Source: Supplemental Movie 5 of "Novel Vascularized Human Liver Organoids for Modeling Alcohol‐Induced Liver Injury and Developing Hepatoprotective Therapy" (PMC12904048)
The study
The authors mix human reprogrammed hepatocyte-like cells (hrHLs) with endothelial cells (HUVECs) and umbilical cord mesenchymal stem cells (HUMSCs) to make organoids called 3HLOs, compare them with hrHL-only organoids (rHLOs), and use them in a chip and in mice to study alcohol-induced liver injury.

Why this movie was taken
It is a perfusion test in the chip. 3HLOs are embedded in type I collagen around a central channel (made with a 220 µm needle) lined with HUVECs, the "microvessel". FITC-labelled 70 kDa dextran (green), a fluorescent tracer, is perfused into the channel, and the site where an organoid lies close to the channel is filmed by fluorescence microscopy. HUVECs may also carry a green label in these chips, so not all green is necessarily dextran. Single panel, no treatment; the clock runs from 00:00 to 05:00 (mm:ss), with images every 30 s according to the methods. The length of the scale bar is not stated for the movie. A companion movie (4) shows rHLOs.

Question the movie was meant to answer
Where does the dextran go over 5 min, in the channel, the neighbouring organoid and the surrounding gel?

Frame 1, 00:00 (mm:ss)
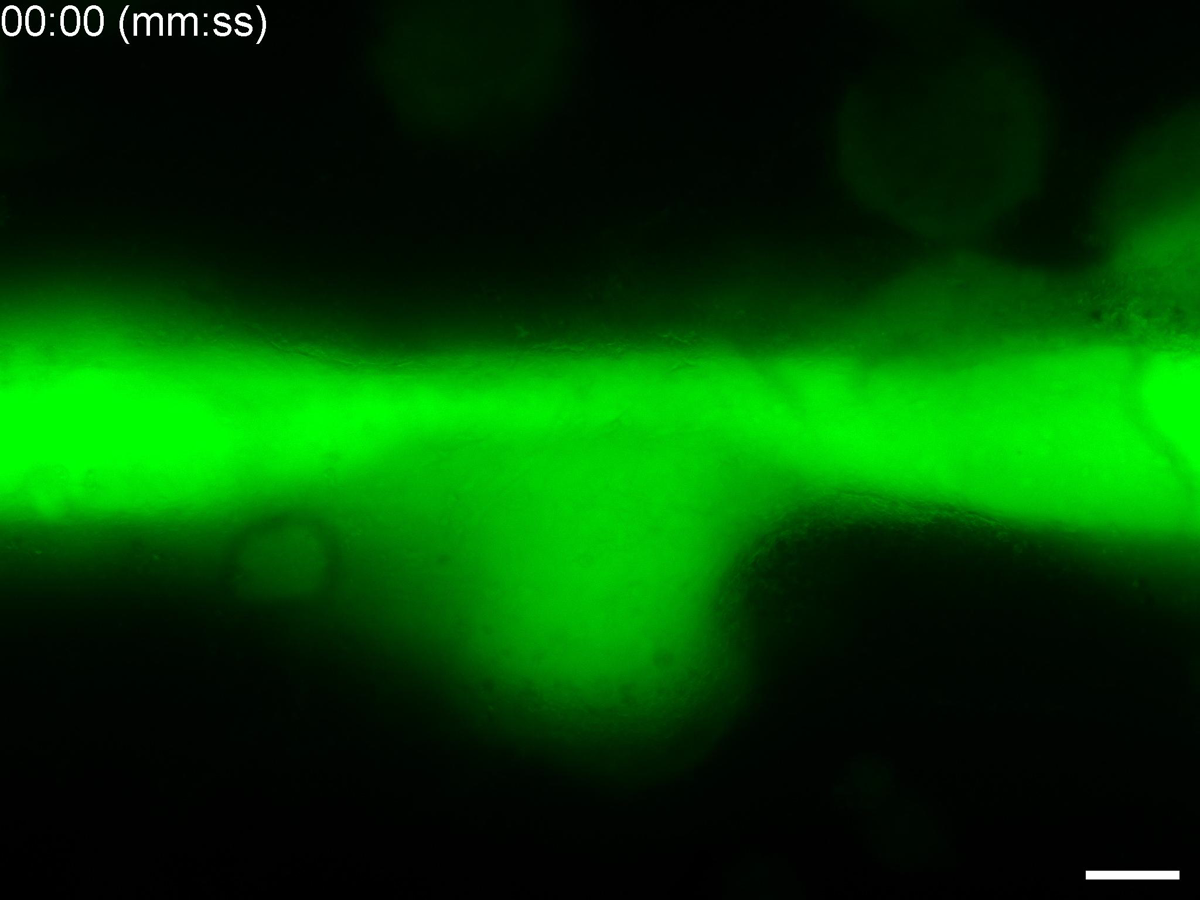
The system is a liver tissue unit on a chip. A collagen channel lined with HUVECs stands in for a vessel, and organoids of hepatocyte-like, endothelial and mesenchymal stem cells sit beside it. In liver, plasma solutes reach hepatocytes through sinusoidal fenestrae of 50–200 nm with no basement membrane [PMC7396565], whereas HUVECs usually form a tighter lining that slows 70 kDa dextran. Collagen pores are far larger than this tracer, so dextran escaping the lining should spread through the gel over minutes. The test is whether it stays in the lumen, enters the organoid, or leaks broadly.

At clock zero the lumen is already filled, so the first arrival of tracer was missed. The brightest band narrows where a rounded body, probably the neighbouring 3HLO, adjoins it and bulges into the gel. This body is already strongly fluorescent, though dimmer than the lumen. A second organoid near the channel beyond it is intermediate, and rounded bodies farther away, probably other organoids, are faint. Signal thus falls with distance from the channel, which autofluorescence or a HUVEC label common to all organoids explains poorly. Early dextran entry is likely, but tracer pooled in a side pocket or over the organoid would look similar. Most distant gel is dark; the halo along the channel could be slight leakage or out-of-focus lumen light.

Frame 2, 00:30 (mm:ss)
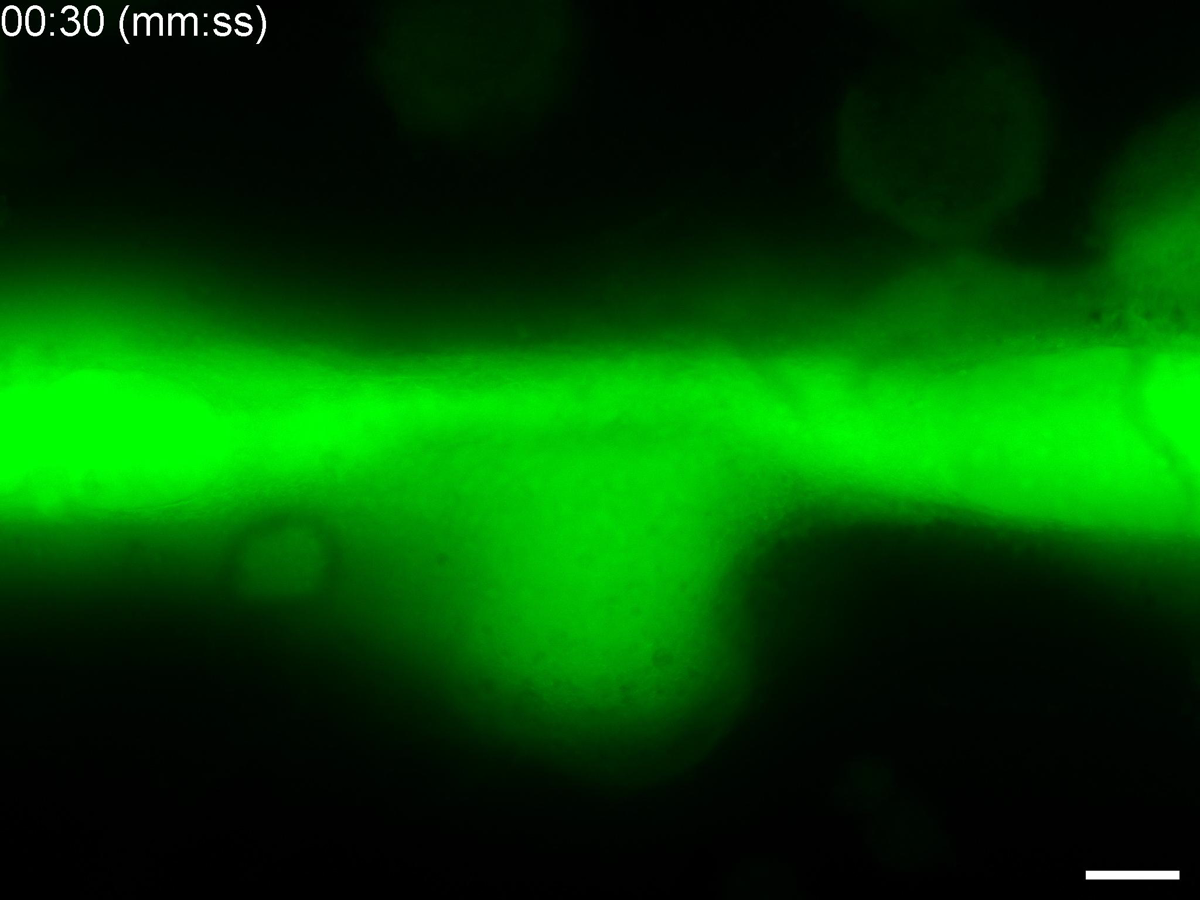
Dextran is now leaving the channel and spreading into the collagen. The gel beside the brightest stretch of lumen brightens by about half on both sides while the lumen's own edges stay put, and the dark gel in the corner between channel and organoid has begun to fill. Out-of-focus lumen light alone should stay constant, so this growth favours the leakage left open at clock zero, although a small focus shift could contribute because fine wall detail has softened. The smooth gradient, fading with distance, suggests diffusion across a leaky or incomplete HUVEC lining rather than a jet through one hole. In other work 40 kDa dextran diffuses at about 45 µm²/s in solution, and collagen gel slows molecules of this size only slightly [PMC3842966], so 70 kDa dextran can move tens of micrometres in 30 s.

The adjoining body's core hardly brightens, so its filling mostly preceded the clock, whether by entry into the organoid or by pooling in a side pocket. Its margin does gain a faint halo all round, including at the far pole, so tracer may be seeping outward there too. The small rounded body beside the channel brightens in step with its surroundings and keeps its dark rim, so uptake there is unproven. The faintest, most distant organoids barely change.

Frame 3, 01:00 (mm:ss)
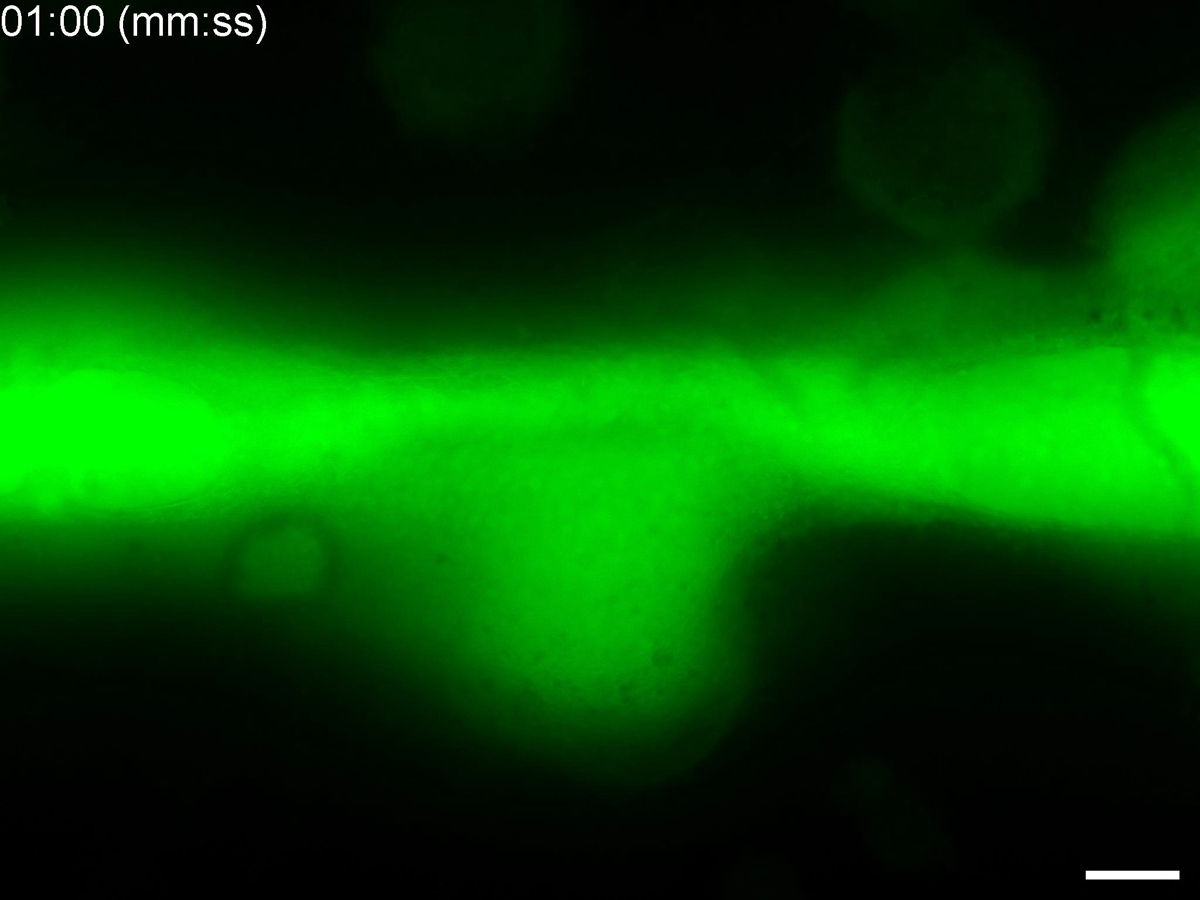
Dextran keeps seeping from the channel into the collagen, but the change is now much smaller. The gel beside the lumen and in the recess between the small rounded body and the large organoid brightens only slightly, still as a smooth gradient. Diffusion predicts some slowing, since spread grows roughly with the square root of time and the gradient flattens as the nearby gel fills. The drop is sharp enough, though, that a focus shift may have added more to the previous widening than I allowed.

The large adjoining body holds nearly steady, dimmer than the lumen and without a visible front crossing it. That fits tracer near a balance between entry and loss, but also a filled side pocket, so organoid entry remains unproven. The small body keeps its dark rim, and the distant organoids and gel are essentially unchanged. On this time scale, tracer remains concentrated in and around the channel and its adjoining body.

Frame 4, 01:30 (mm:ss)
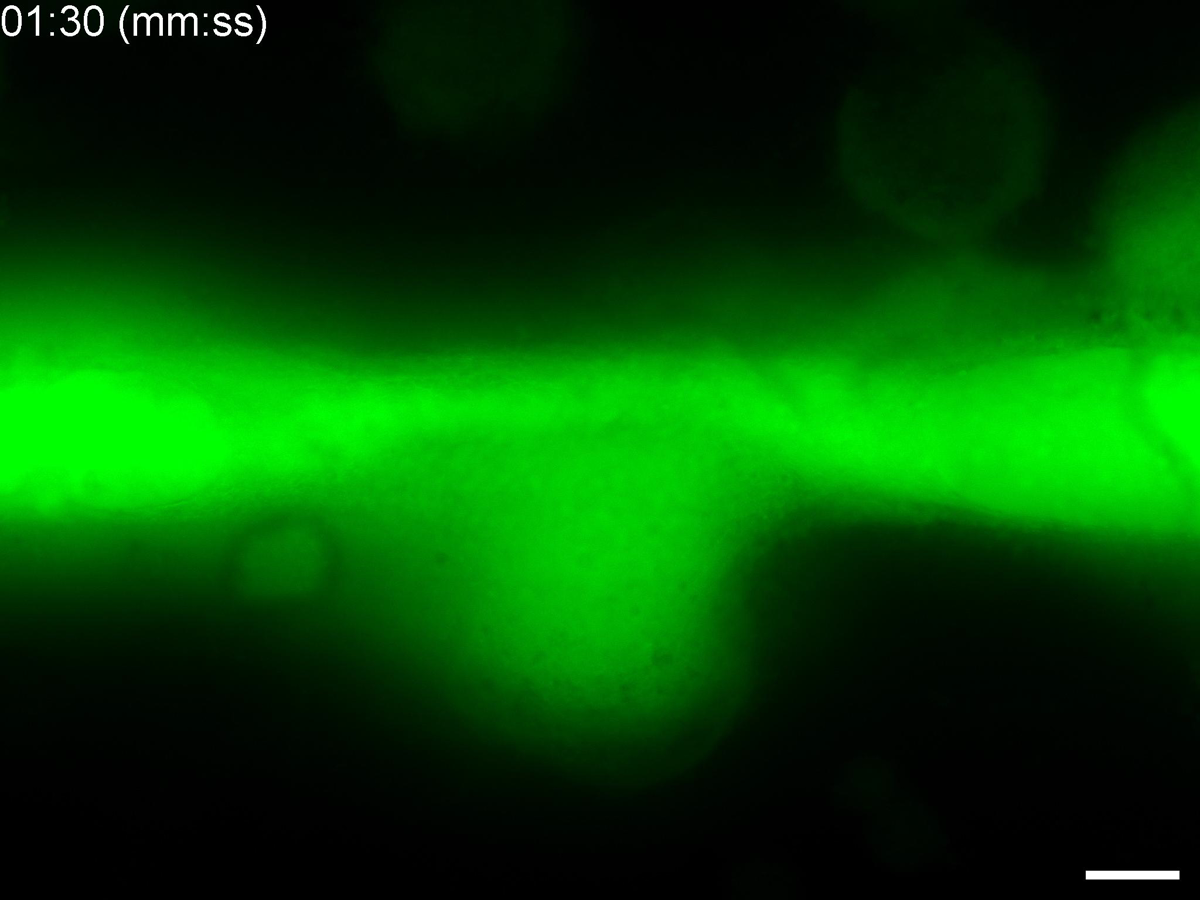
Dextran continues to seep into the collagen, and slightly faster than in the previous interval. The gel beside the lumen brightens by about a tenth on both sides while the lumen does not, and the dark corner beside the large body fills by a similar fraction, again as a smooth gradient with no jet. A spread that persists and does not weaken fits steady passage across a permeable HUVEC lining better than a one-off focus shift.

The small rounded body's interior, its dark rim and the surrounding gel all gain nearly the same amount, so it stands out less. An equal gain everywhere is what tracer above and below the body would add, so it shows neither uptake nor exclusion of dextran.

A dark patch appears in the bright lumen where it starts to narrow toward the large body. It was absent 30 s ago, so it is probably a loose cell or clump in the channel fluid rather than a fixed part of the wall.

The large adjoining body again holds steady in its core, so whether it is a filled organoid or a pocket stays open. Distant organoids are unchanged.

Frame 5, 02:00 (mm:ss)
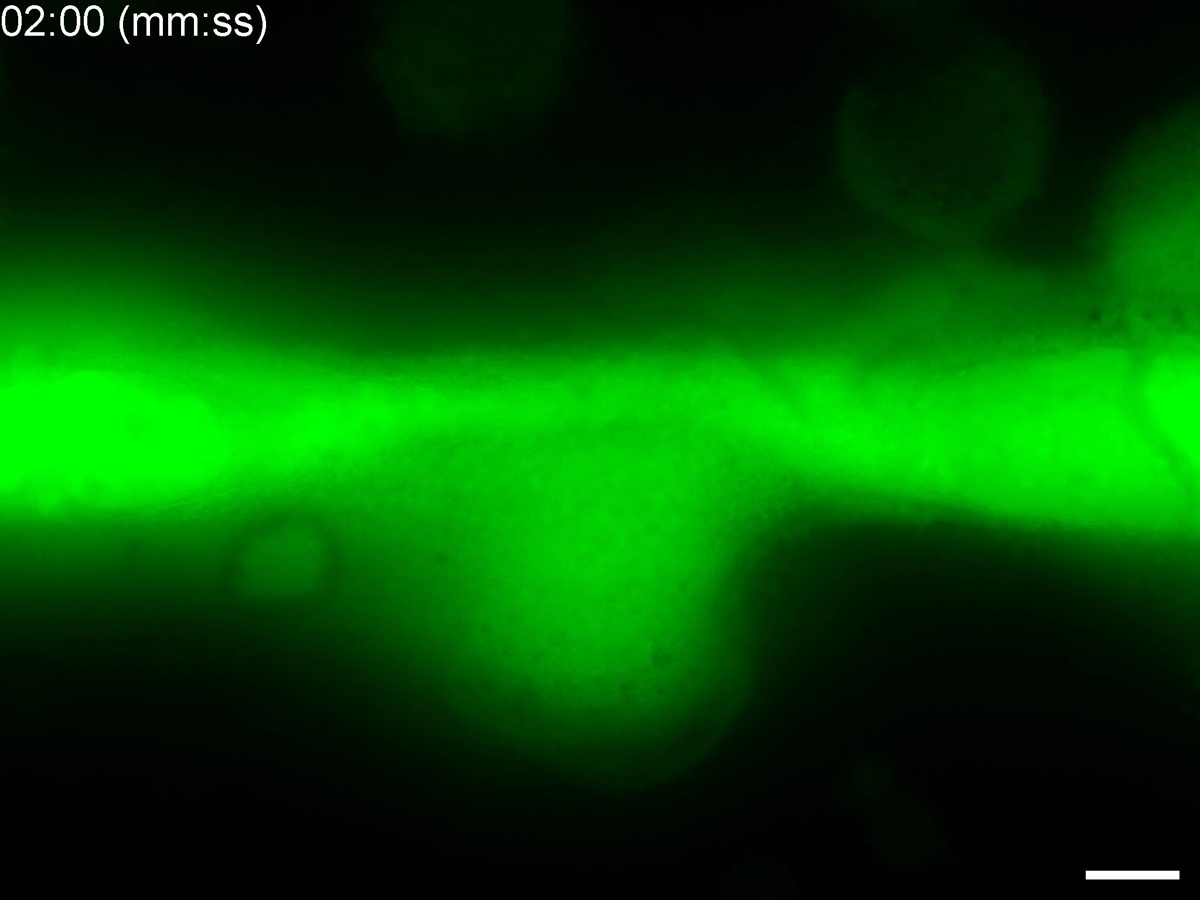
Dextran continues its steady seep into the collagen, with no new route opening. The gel flanking the wide, brightest stretch of lumen gains nearly a tenth on both sides, about as much as in the previous interval, and the gradient stays smooth. Leakage is easiest to see here, perhaps because this stretch holds the most tracer, which would give a steeper outward gradient; a locally leakier HUVEC lining could do the same. The lumen is saturated here, so a change in its own concentration would be hidden.

The dark patch at the narrowing lumen has gone and a fainter one shows in the widest, brightest stretch, so some material in the channel is mobile.

The small rounded body's interior gains as much as the gel around it and its dark rim persists, so light from tracer above or below remains enough to explain it.

The large adjoining body's core does not brighten and no front crosses it, but its dim far margin gains a little. Slow outward seepage is therefore possible, whether the body is a filled organoid or a side pocket. Distant organoids brighten by about a twentieth, too little to tell arriving tracer from haze.

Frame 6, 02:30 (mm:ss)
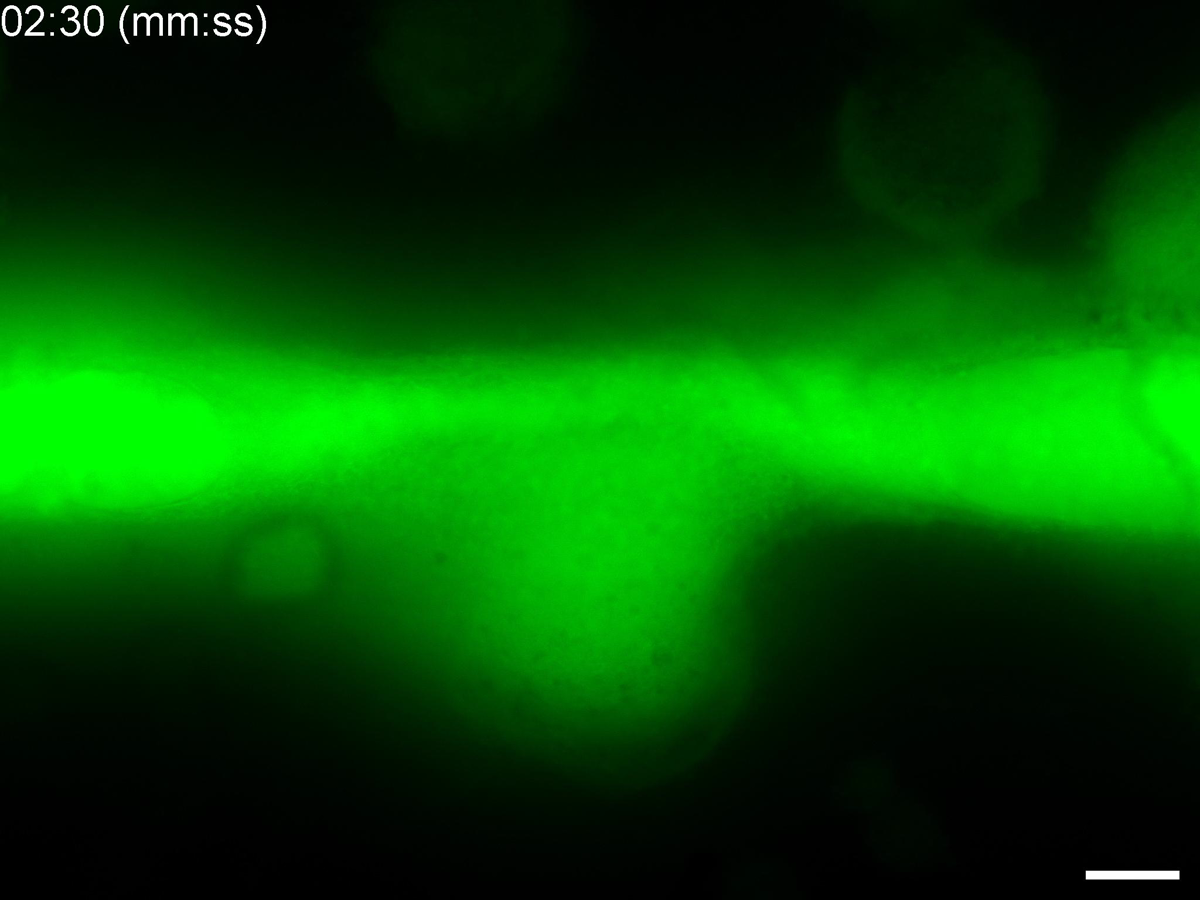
Dextran keeps seeping into the collagen at about the same pace as before. The gel flanking the brightest stretch of lumen gains another 6–8% while the lumen and the large body's core do not brighten, so this is a real gain. The outer limit of the halo moves roughly 10–15 µm farther out, taking the channel as about as wide as the needle. A spread that does not slow suggests that passage through the HUVEC lining, more than diffusion through the gel, sets the rate.

The channel wall looks uneven as a barrier. At equal distance from the wall, the gel beside the brightest stretch carries more signal than the gel in the corner beyond the large body, which nevertheless fills slightly in this interval. The HUVEC lining may be more intact there, although lower lumen brightness or a wall closer to focus could also contribute.

The large body's core shows no gain, and only its faint outer margin creeps outward, so organoid entry and a filled side pocket remain equally open. Distant organoids brighten by another twentieth, more in absolute terms than the gel beside them; slow tracer arrival or out-of-plane haze could do this.

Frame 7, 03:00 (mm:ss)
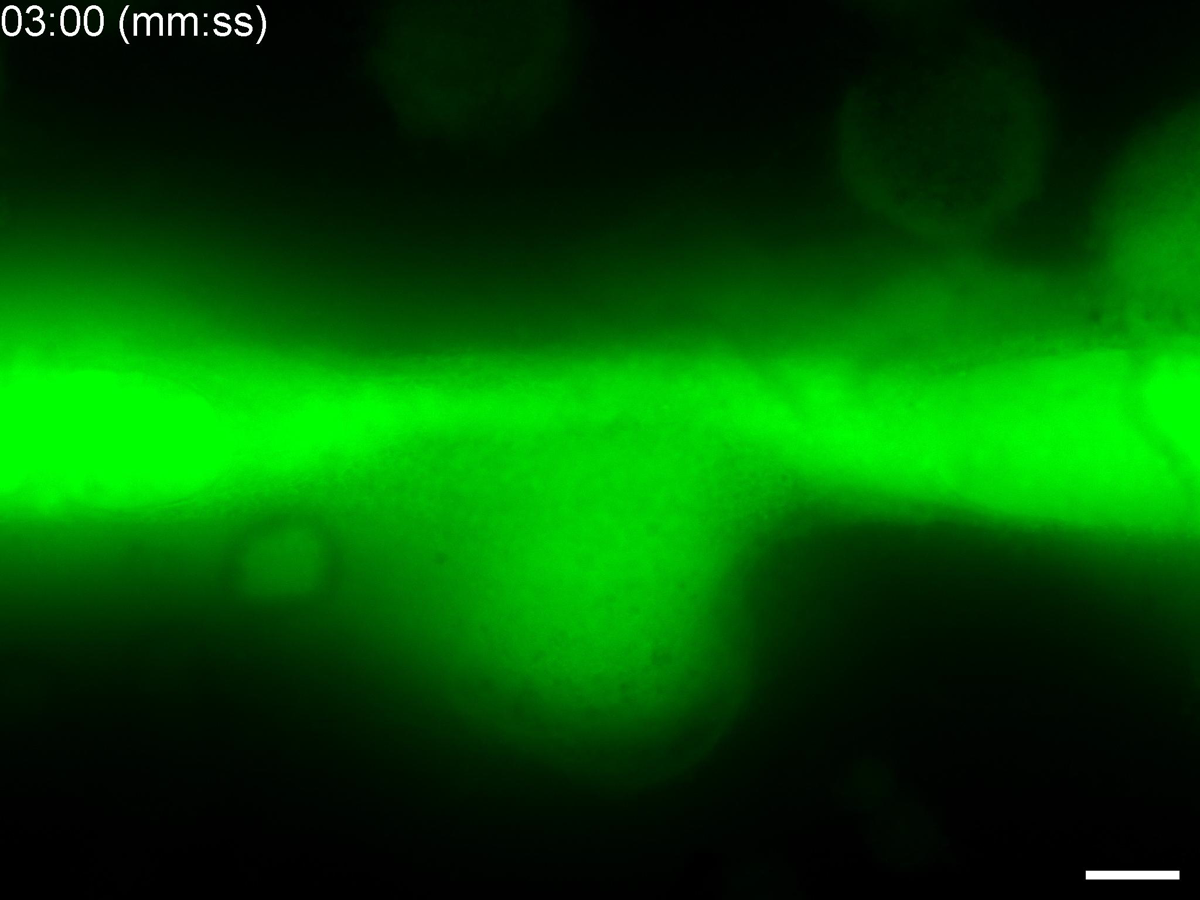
Dextran is still seeping into the collagen, without a new route. The gel flanking the brightest stretch of lumen gains about a tenth, but the unsaturated lumen and the large body's core also brighten by 3–4%, so part of this step is probably a change in illumination. The rest is close to the usual gain, and the halo's outer limit advances as before. The small rounded body brightens along with its surroundings and keeps its dark rim, so light from tracer above and below it remains a likely explanation. The rim could mark tightly packed cells or matrix that hold little dextran, or an optical edge.

The large body's core rises no more than the lumen does, so it shows no real filling. Its faint far margin gains slightly more than that, in keeping with slow seepage outward.

The organoid close to the channel beyond the large body is still clearly brighter than those farther off and than the gel beside it, and it too rises slightly more than the lumen. Dextran entering through contact with the channel could explain this, as could leaked tracer in front of it, on top of a stronger cell label or greater thickness. Distant organoids also gain a little.

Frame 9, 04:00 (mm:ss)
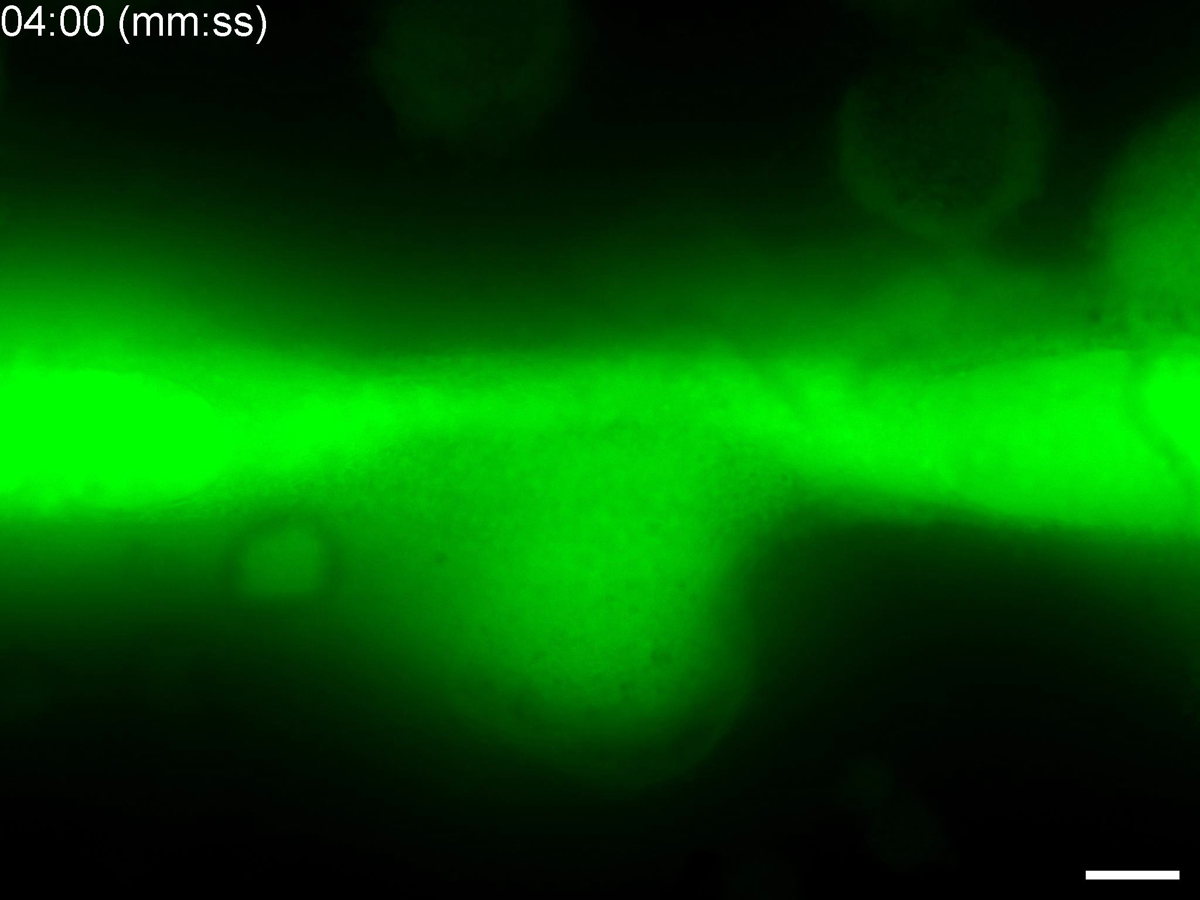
Dextran continues its seep into the collagen. The gel on both sides of the brightest stretch of lumen fills a little further outward, still as a smooth gradient. The gain over this minute matches what 30 s brought before; because the image stamped 03:30 repeats the one at 03:00, the true time elapsed is uncertain and this is not evidence that leakage is slowing. The small rounded body and its surroundings brighten together and its dark rim persists, so uptake there remains unproven.

Beyond the large body, the gel in the corner next to the lumen also fills, by a similar fraction but from a lower level, so it stays dimmer than gel beside the brightest stretch. That lasting difference fits a locally tighter HUVEC lining, although lower lumen brightness or a difference in focus is not excluded.

The large body's core holds steady while its faint outer margin gains slightly. Slow escape across that margin would fit an organoid whose packed cells hinder tracer or a HUVEC-lined pocket; a freely open pocket is less likely. Distant organoids gain a few percent.

